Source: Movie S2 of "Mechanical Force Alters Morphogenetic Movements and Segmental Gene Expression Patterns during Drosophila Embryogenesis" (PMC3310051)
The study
The authors film living Drosophila embryos by confocal microscopy and disturb them with laser ablation or with magnetic tweezers pulling on injected beads. They ask how cell movements, nuclear shape and segmental gene expression are related during early development.

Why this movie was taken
It belongs to the description of normal development, before any perturbation. The embryo expresses histone H2B-EGFP, which marks nuclei (shown in grey-white). It lies dorsal side down on the coverslip and is imaged from the dorsal side, in the posterior region; the posterior end appears to be at the bottom. Single panel. The coloured lines and numbers are not fluorescence: they are tracks of individual nuclear centroids, drawn with the ImageJ plugin MTrackJ. Each nucleus is followed in two dimensions until it leaves the focal plane. The related figure counts time zero as the blastoderm stage, after cellularization, and the tracking covers germ band extension. There is no printed clock or scale bar; frame interval and scale are not stated.

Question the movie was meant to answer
How do individual nuclei in this region move over time, and how do their paths compare with one another?

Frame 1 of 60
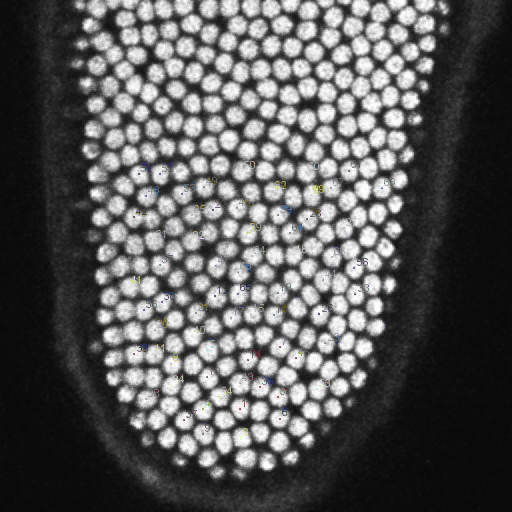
This is the dorsal posterior epithelium of a Drosophila embryo at the blastoderm stage, a single sheet of cells that is about to be reshaped by gastrulation. H2B-EGFP is built into chromatin, so each bright disc is one nucleus. After cellularization every nucleus sits in its own columnar cell, so its path mostly reports the movement of that cell, although nuclei can also shift along the cell's depth and leave focus.

In other work, germ band extension is driven by ventrolateral cells, which exchange neighbours using planar-polarised myosin II, and by the invaginating posterior midgut, which pulls on the tissue. Together they carry the germ band around the posterior pole and forward along the dorsal side, where the presumptive amnioserosa yields. The tracks will test whether nuclei here move as a coherent stream or take paths that depend on position.

For now the sheet looks unstrained. Nuclei are round, similar in size and closely packed, with no furrow or cleared area. None shows condensed mitotic chromosomes, which fits the long interphase of cycle 14. Nuclei look smaller at the margins because the embryo curves out of the focal plane. The numbered nuclei carry only starting points, so no movement can be judged yet.

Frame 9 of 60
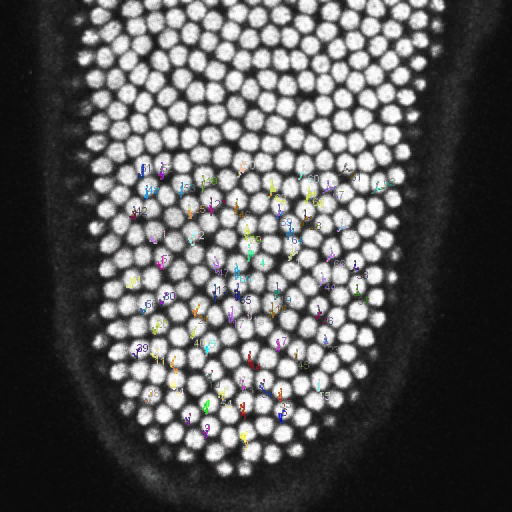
The dorsal posterior sheet is swaying to and fro along the embryo's long axis, with a small net gain toward the anterior. Nuclei creep forward at first, swing back by up to half a nuclear diameter by frame 6, then run forward by over half a diameter to frame 9. They end about half a diameter ahead of where they started, somewhat less near the pole. The surrounding envelope stays put, so the tissue is sliding inside its shell rather than the whole embryo drifting.

The sway is shared: nuclei at the front and rear move together, with the same sign and only a fraction of a frame apart, and the swing is widest anteriorly. Cells are therefore being moved as one sheet, not jittering separately or crawling. Flow of the yolk and cytoplasm beneath them is a likely cause, but neither is labelled. Because the anterior part turns slightly first, the disturbance probably does not start at the posterior pole.

Neighbours largely keep their spacing. At the front, nuclei on both flanks end about a quarter of a diameter closer to the midline. The net direction would fit early dorsal displacement of posterior tissue, but the driving ventrolateral and midgut cells are out of view. Nuclei remain round, with no furrow or mitosis, so overt gastrulation has not reached this region.

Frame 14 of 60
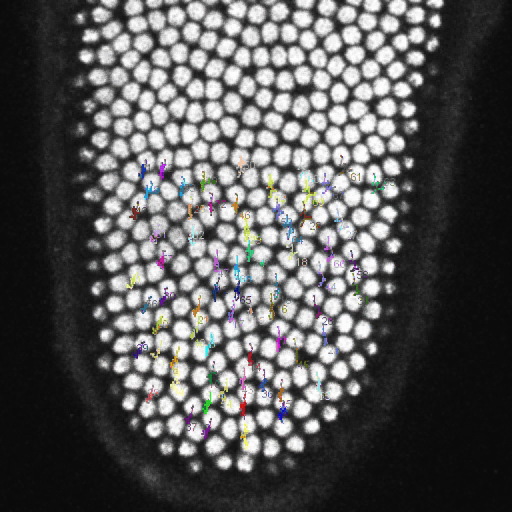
The dorsal posterior sheet is still barely moving, and its slow anterior drift comes in small steps. From frames 9 to 12 nuclei mainly rock around their positions, so their tracks thicken and gain short side branches. In frames 13 and 14 many tracks gain a short anterior tip, clearest near the midline and posteriorly, while some at one flank stay compact. The net shift since frame 9 is only about a third to half a nuclear diameter.

Nuclei at the pole move with the rest, and a few dim ones appear behind them. They are probably coming into focus as cells round the posterior curve, which would fit early rotation of the pole toward the dorsal side, though a small focus change could look similar.

Neighbours stay together and nuclei remain round, so the cells are still being carried passively, without visible intercalation. The rocking probably reflects shared yolk and cytoplasmic motion, with a weak pull from outside this region beginning to bias it.

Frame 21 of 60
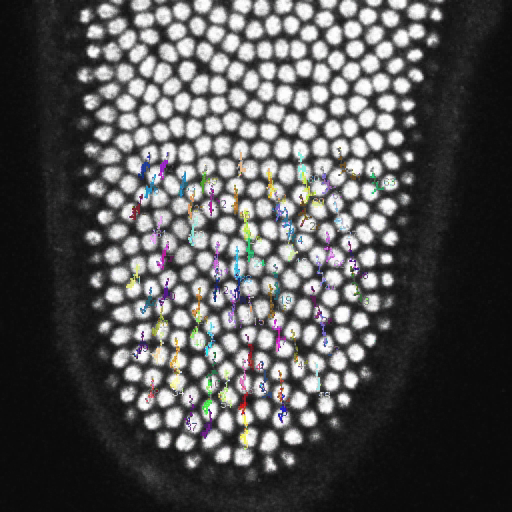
The posterior dorsal sheet is now making net anterior progress, with little slipping back. Nuclei move little at first and most in the second half of the interval, covering a bit under half a nuclear diameter. Nuclei well forward of the tracked field shift about as far as those near the pole, so there is no sign yet of tissue piling up between them.

Dim nuclei at the pole have brightened while moving forward, and fainter ones now follow them. That strengthens the reading that cells are being carried around the posterior curve, since a focus change alone would not move their neighbours forward.

Midline tracks run nearly straight, while many on both flanks lean slightly toward the midline as they advance. This may be weak convergence or the effect of viewing a curved surface in two dimensions. Neighbours stay together and nuclei stay round, so a passive pull from outside the view, probably early midgut and germ band movement, remains the likeliest cause.

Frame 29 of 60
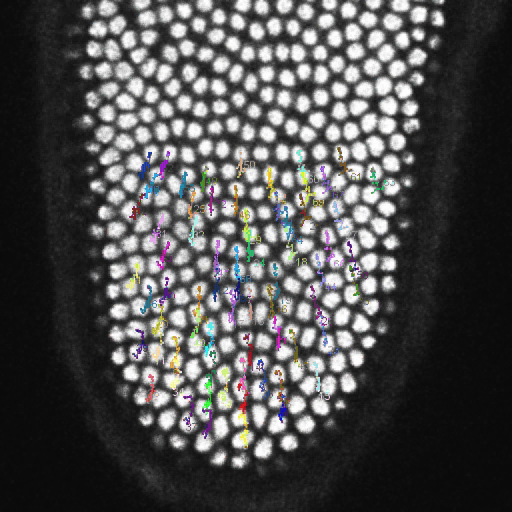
The posterior dorsal sheet has stalled and slipped back slightly. Nuclei on the midline and one flank end about a fifth to a quarter of a diameter farther posterior, near the pole and well forward alike, while the other flank hardly slips or gains a little. Few tracks gain an anterior tip. Several nuclei that had come into view at the pole have faded again, so the tissue there has probably rolled back slightly around the curve.

Much of this change is a small turn of the sheet in its own plane, by about one degree: one side goes back, the other does not, and the pole swings sideways. The flanks do not measurably move apart. The last note's steady advance now looks more like one phase of a reversible movement than the start of sustained germ band extension. Neighbours stay together, so the sheet is probably being shifted by yolk or by forces elsewhere, though neither is visible here; a slight turn of the embryo inside its shell would look similar.

Nuclei farther forward look slightly smaller and more separated, while many near the posterior midline look dimmer. This probably reflects nuclei shifting in depth or a change in focus, since there is no furrow or mitosis. A few near the pole look slightly elongated, too weak a change to prove stretching.

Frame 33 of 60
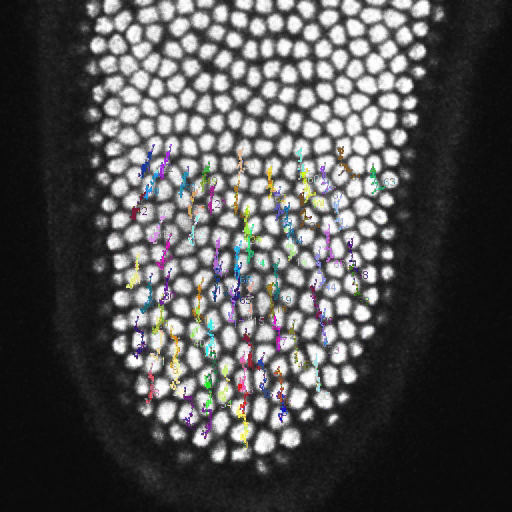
The posterior dorsal sheet has resumed its forward movement, reversing the recent slip. Nuclei barely progress until about frame 31, then most shift anteriorly over frames 32 and 33. Those near the midline, both at the pole and farther forward, move roughly a third to half a diameter, while many along the posterior flanks move somewhat more. Several flank tracks, especially on one side, now pass their previous anterior tips and lean toward the midline, so this is more than recovery of lost ground.

Faint nuclei reappear behind the pole, consistent with cells again being carried around the curve. The larger lateral movement could mean that the pull reaches this tissue through its flanks, as expected if ventrolateral germ band cells were beginning to extend, but surface curvature also distorts lateral paths.

Neighbours still travel together, without clear exchange, furrow or mitosis. A patch of dim nuclei off the midline persists, probably because those nuclei lie at a different depth.

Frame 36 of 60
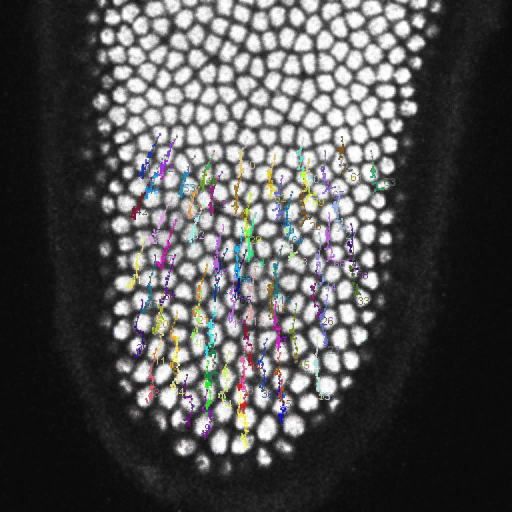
The posterior dorsal sheet has moved from rocking into sustained anterior flow, probably the beginning of germ band extension here. Nuclei advance in every frame, fastest after frame 34, and cover most of a diameter in three frames without visible slipping back. Their newest path segments are thin and straight, unlike the tangled older parts, so directed pull now outweighs the jitter.

Nuclei at the pole and through the posterior half move about a full step, while those at the front of the tracked field cover roughly two-thirds as much. This gradient suggests slight compression along the long axis, as expected if posterior tissue is pushing forward or being carried by rotation of the midgut primordium, which is not seen directly. New nuclei behind the pole support continued movement around the curve.

The inward lean is strong on one flank but nearly absent on the other, so simple symmetric convergence does not explain it; a slight roll may contribute. Neighbours remain together, with no clear exchange or mitosis.

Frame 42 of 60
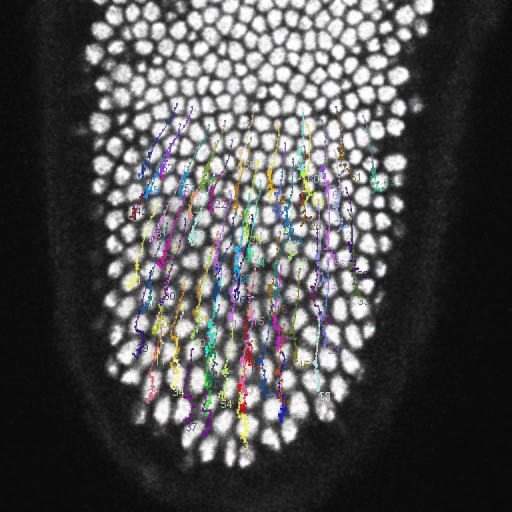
The posterior dorsal sheet keeps flowing forward in every frame, its largest displacement so far and now convincingly large-scale dorsal flow. Nuclei in the middle of the sheet advance about two diameters over the interval, fastest between frames 36 and 39, at a third of a diameter or more per frame. Those at the front move about one and a half and keep a steady pace. Nuclei near the pole manage only about one and have almost stopped by frame 42. The flow has therefore split: tissue toward the front of the field is still being compressed, while tissue toward the pole is being drawn out.

New nuclei still appear at the pole, so cells are probably still rolling round from the posterior end, as expected if germ band extension and midgut rotation are carrying them, but this supply is slackening. At the front, both flanks lean inward, more strongly on one side, while many midline tracks veer slightly sideways; convergence plus a small roll fits best. Nuclei ahead of the tracks look tightly packed.

Many posterior nuclei have become oval, roughly along the flow, and are more widely spaced. Lengthening of the tissue here fits stretching, though motion around the curve looks shorter from above and tilted columnar cells would also show longer profiles. Neighbours still mostly travel together, without visible mitosis.

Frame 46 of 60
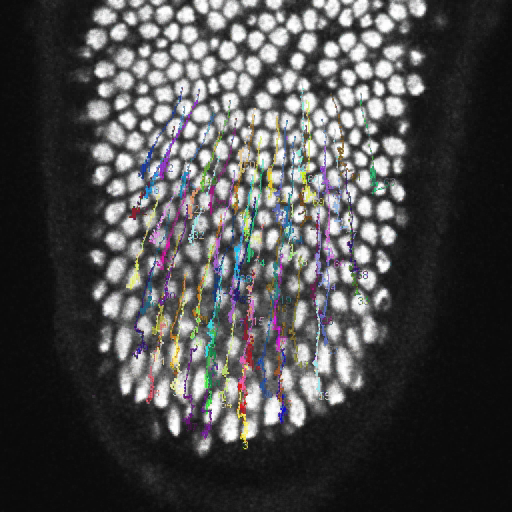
The dorsal sheet is being stretched along the embryo's axis, because its rear has stopped while its front keeps moving. Nuclei around the front of the tracked field advance a little over one diameter, those in its middle about half, and those near the pole not at all or slightly backward on the flanks. Midline and flank nuclei at the front move similarly, so the difference runs from front to rear rather than from side to side. Nuclei at the rear lengthen further and now nearly all align with the axis. Apical constriction of the midgut primordium beyond the pole could be holding the rear back. In other work, germ band cells lengthen along this axis most strongly near the posterior midgut, which pulls on them (PMC4636290), but that tissue is not visible here. Cells turning around the curved rear would also look slowed.

Just ahead of the tracked nuclei, the dorsal tissue begins to deform out of the plane. A tightly packed patch at frame 42 breaks up from frames 43 to 44, and by frame 46 an oblique dark band runs from the midline toward one flank, with small, partly focused nuclei among larger ones. Nuclei there are probably sinking, as expected for a shallow dorsal fold or for presumptive amnioserosa changing shape; without membranes or depth these cannot be separated from nuclei shifting within cells.

Nuclei along the posterior midline become hazy and dim, so cells there may be tilting or sinking. Fewer nuclei now refill the pole. No mitosis is visible.

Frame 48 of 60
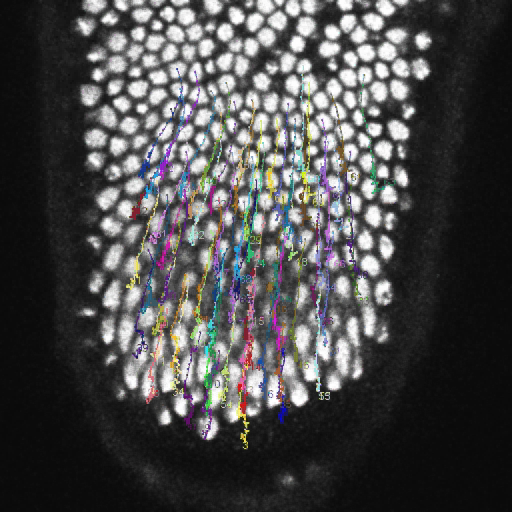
The posterior dorsal sheet has picked up again, and its stalled rear now moves with it. Nuclei across the midline, the flanks and most of the rear advance by just under a diameter in two frames, so the stretching of the last interval has largely stopped. Tracks that gain nothing probably belong to nuclei that left focus, not to stationary cells.

At the front, the inward lean is giving way: the outermost tracks on both flanks run straight forward, then veer slightly outward by frame 48. Tissue may be starting to spread around the deforming dorsal region, where the dark band persists and is carried forward, which fits a change in the tissue better than passing flicker.

The rear edge moves forward without being refilled, leaving a wider gap at the pole, while posterior flank nuclei stay long and midline nuclei stay hazy. Probably cells there are tilting or sinking as the midgut region turns inward, though a narrowing optical section through the curved rear could contribute. No invagination or mitosis is resolved.

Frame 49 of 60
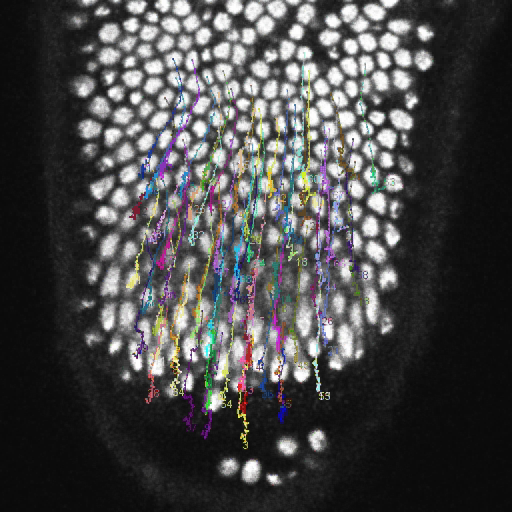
A new group of cells is arriving on the dorsal side from around the posterior tip. These are probably pole cells, the germline precursors, because their four or five bright nuclei are round and loosely spaced and lie beyond a dark gap behind the epithelium. Only a faint spot preceded them at frame 48. In other work, pole cells ride on the posterior midgut primordium as germ band extension carries it dorsally. That plate would then lie beneath or beside the gap, out of focus, though no germline marker confirms this.

The sheet ahead surges in this single frame. Nuclei at its rear edge advance about one diameter, and the front tracks roughly two-thirds of that, so some axial compression may be returning, although nuclei leaving focus at the rear could exaggerate it. Outer front tracks still veer slightly outward.

My suggestion that the midgut region was already turning inward now looks premature: its likely passengers have only just come into view.

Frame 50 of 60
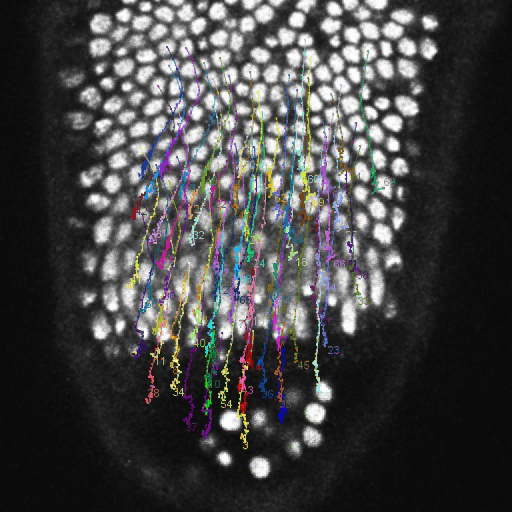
The pole-cell group is being carried rapidly onto the dorsal side. About ten nuclei are now in view, up from about five, and the group lies nearly three diameters farther anterior, though individual matches are uncertain after one step. The group advances behind the retreating epithelial edge, and the dark gap persists, as expected if both ride the same moving surface. Bright nuclei form a loose arc around dimmer ones, so the cells probably sit at different depths on a curved plate; this alone does not show that the midgut primordium has become a cup.

The epithelium ahead moves less the farther it is from the plate. Front nuclei gain about three-quarters of a diameter and those nearer the rear about one to one and a half, while the visible edge retreats by two and a half to three. The gradient means the sheet is shortening along its axis. The remaining difference means that at least a row of nuclei leaves view at the edge, probably by tilting or sinking. In other work, posterior midgut invagination involves a mechanical relay from cell to cell (PMC7054018), so these rows may be joining the fold, but no fold is resolved. Posterior flank nuclei remain strongly elongated, and the outer front tracks veer outward, so tissue may be spreading around the deforming dorsal region.

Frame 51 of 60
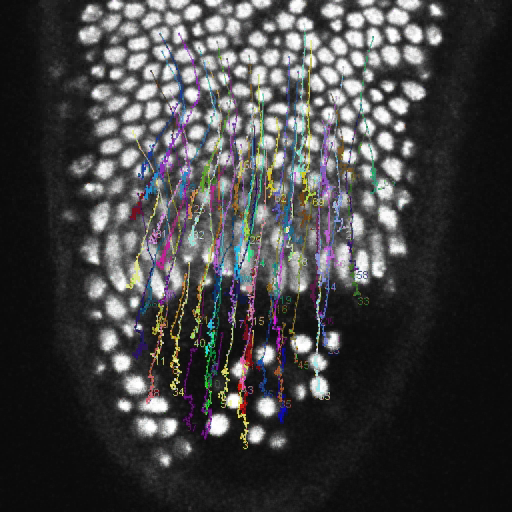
The pole-cell group continues to sweep onto the dorsal side, and many more nuclei are now in view. The group lies roughly three diameters farther anterior, and the epithelium's rear edge retreats by about two and a half, so the dark gap between them is nearly preserved. This supports both riding one surface, presumably the rotating midgut primordium.

Front nuclei advance just under one diameter and those nearer the rear about one and a quarter. The edge's larger retreat therefore combines axial shortening of the sheet with rear nuclei leaving view, probably by tilting or sinking, as their hazy, elongated profiles suggest.

Outer front tracks veer outward on both flanks, and the sheet broadens there, strengthening the case for sideways spreading.

On one flank, a string of rounder nuclei links the epithelium to the pole-cell group. Some may be epithelial cells at the plate's rim, which H2B alone cannot distinguish. The other flank stays empty, so the plate may be arriving tilted, or the embryo has rolled slightly.

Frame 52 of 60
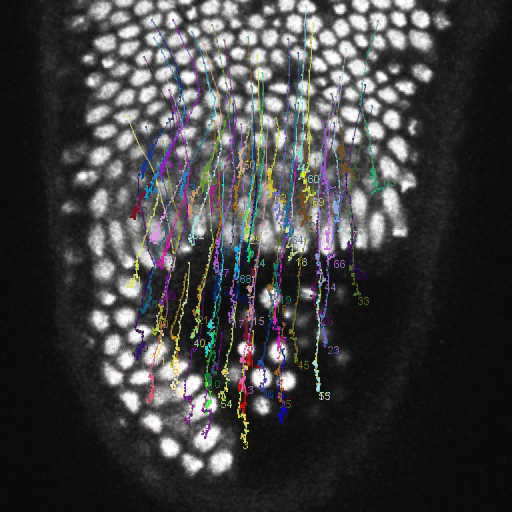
The posterior plate is still swinging onto the dorsal side, now followed by epithelium from behind it. On one flank, the string of nuclei has become a broad, closely packed sheet that curves behind the round pole-cell nuclei. Many nuclei in it are oval and point obliquely toward them, with hazy profiles between. This supports an epithelial rim rather than more pole cells, probably midgut primordium with adjoining germ band, its columnar cells tilting around a curved plate. Without membranes or depth, a closed cup is not shown.

The pole cells appear to advance about three diameters, though matches are tentative, while the epithelial edge ahead retreats just over two, so the gap narrows slightly. Pole-cell nuclei on the flank opposite the rim fade, probably as they leave the focal plane, which fits a tilted plate or slight roll.

Front tracks gain under one diameter and still splay outward. Compression and sinking at the sheet's rear therefore probably continue, where nuclei form an abrupt row of elongated profiles.

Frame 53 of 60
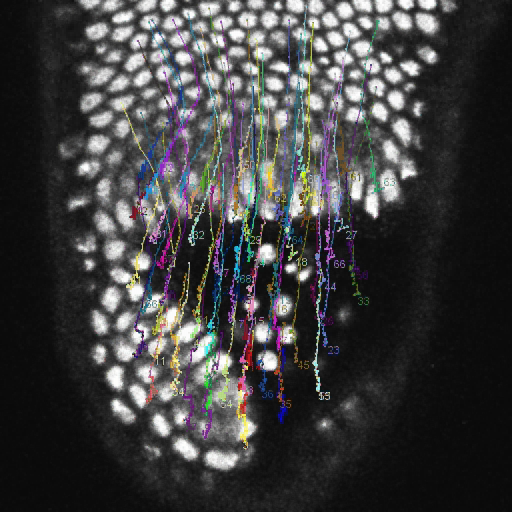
The pole cells are riding the moving posterior plate as one passive cargo. Six of their nuclei keep almost the same arrangement while advancing about two and a half diameters, so matching is secure here, and the shared step argues against individual crawling. The epithelial edge ahead retreats just under two, and the gap narrows again, perhaps because the intervening surface is shortening or dipping out of focus.

Behind the pole cells, the epithelial rim now reaches past the midline. An inner row of oblique, elongated nuclei and an outer row flank a diffuse patch, probably columnar midgut primordium cells seen tilted on a curved plate. Faint nuclei also appear on the previously empty flank behind the plate, suggesting that its other side is arriving late, as a tilt or slight roll would produce. A closed cup is still not shown.

Active flank tracks gain about one diameter and splay outward, so tissue ahead probably continues to shorten and spread, with tilting rear nuclei exaggerating the difference.

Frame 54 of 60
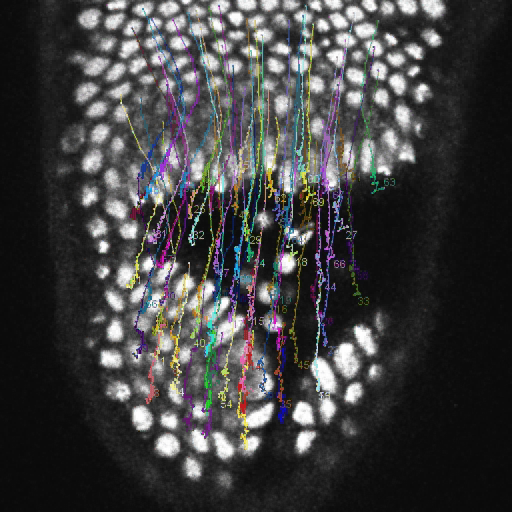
The posterior plate now appears on both flanks, so its epithelium forms a horseshoe behind the pole cells. On the flank that was empty, large oval nuclei have come into focus, angled toward the midline and roughly mirroring the oblique row opposite. This supports late arrival of a tilted plate. The converging orientations suggest columnar midgut primordium and adjoining germ band cells leaning toward a concave surface. The dark wedge between the arms lies where the ventral midline, carried around the pole, would meet the plate, so it may be the seam between left and right germ band. The paper's whole-embryo movie shows a midline line of this kind running back from the midgut opening, though depth is not shown here.

Most matchable pole cells advance together by a little over two diameters. Several others fade and the leading one dims, perhaps as the plate carries them deeper, though they may just be leaving the optical section.

The epithelial edge ahead retreats nearly two diameters, while front nuclei gain just under one, so shortening or tilting there continues. Rounder nuclei now follow around the pole, probably germ band epithelium trailing the plate.

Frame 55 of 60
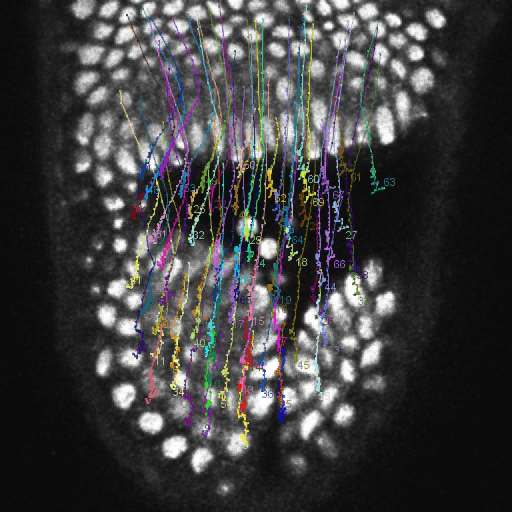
The posterior plate keeps swinging forward, and its late side is catching up. The new flank now carries several rows of nuclei instead of a few large ovals, and its front reaches roughly three diameters farther anterior. The opposite arm's oblique nuclei, sharp before, fade to haze, probably as those columnar cells tilt or sink below the focal plane, although a slight roll could affect the two sides oppositely.

The two arms draw together along the midline, and nuclei fill much of the dark wedge between them. A narrower dark cleft remains, running back toward the pole. This is what the ventral midline of the germ band would look like once brought onto the dorsal side, with left and right halves meeting along it. It does not by itself show a closed cup.

Only about four pole-cell nuclei remain clear, and their matches are uncertain. Some may be descending with the plate, but loss of focus alone would look the same.

The epithelial edge ahead retreats nearly two diameters, while front nuclei gain just under one. Its rear nuclei form longer axial profiles, consistent with continued tilting or compression.

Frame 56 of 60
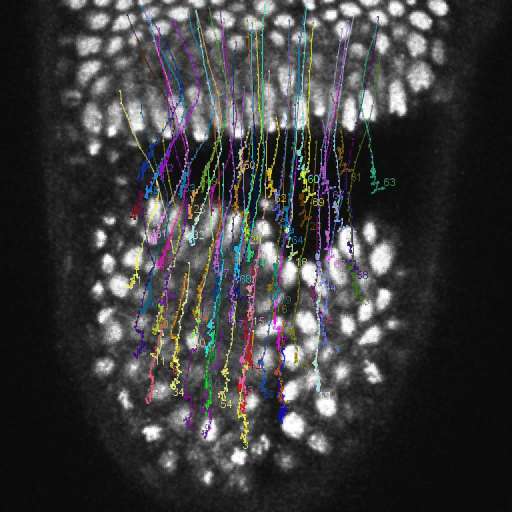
The posterior plate keeps moving forward while the pole cells drop out of view, which would fit their being carried down into the forming midgut pocket. Two bright, round nuclei led the group. Now only a faint spot lies near their expected path, although leaving the optical section would look the same.

The plate's two arms advance about two diameters or slightly more and are now joined across the midline by a nearly continuous, notched front of oval nuclei. This probably means epithelium is filling in behind the pole cells as the midgut primordium turns, with the notch at the seam between the two arms; a sealed pocket is not shown. The older epithelial edge retreats about one and a half diameters, so the gap narrows again, while front nuclei gain about two-thirds. Tissue between the edge and those nuclei is probably still shortening or tilting.

Around the pole, large round nuclei give way to smaller, bright, ragged profiles. Some may have condensed chromatin at the onset of germ band mitoses, but slices through nuclear caps could look similar.

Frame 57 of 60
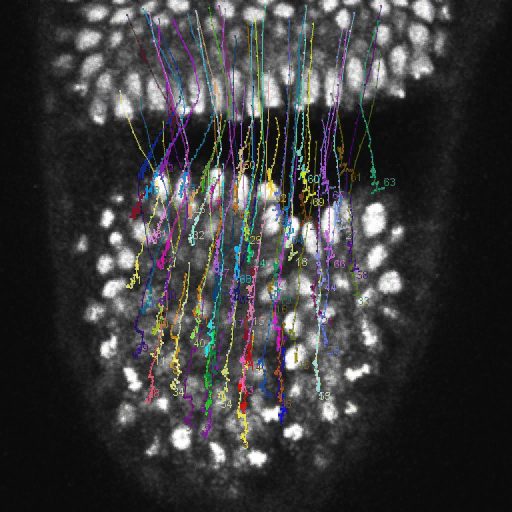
The posterior epithelium is now closing up behind the place where the pole cells were. The last faint spot on their path is gone, so none remains in view. Their loss still fits being carried down into the midgut pocket, which is not itself resolved.

The advancing front moves roughly one and a half to two diameters, and its central notch becomes shallower as oval nuclei line up across it. The older edge ahead retreats about one diameter, so the gap narrows again. Nuclei elongated along the axis now line much of both sides, as expected if columnar cells tilt over opposing lips of an invagination, though an optical section through two curved surfaces could look alike. Only a few front tracks lengthen, by about half a diameter.

Toward the pole, several nuclei have become compact, very bright bars or lobed shapes on both flanks. This strengthens the case for condensed mitotic chromosomes, probably post-blastoderm divisions, although no separating daughter pair is clearly followed.

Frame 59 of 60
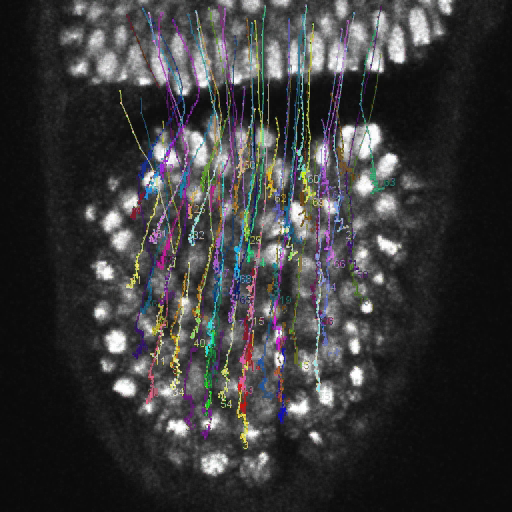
The two epithelial edges continue to approach each other, but the dorsal flow is slowing. Nuclei at the advancing front cover roughly two diameters over both frames on one flank and more on the other, while the older edge ahead retreats just over one. That edge has become an even palisade of long, axially aligned nuclei, as expected if columnar cells are seen side-on as the sheet bends inward, with compression perhaps adding to it.

The front briefly evens out at frame 58. Its flanks then advance past a lagging midline, so the notch returns and my reading of steady closure was too simple. Midline cells may be descending toward the midgut pocket, although focus loss could also notch the front. No pole cells reappear.

Toward the pole, most bar-shaped chromatin gives way to smaller round nuclei, possibly daughters, while two large nuclei look mottled, perhaps early in condensation; no division is followed. Hardly any tracks lengthen, so these movements come from untracked nuclei.

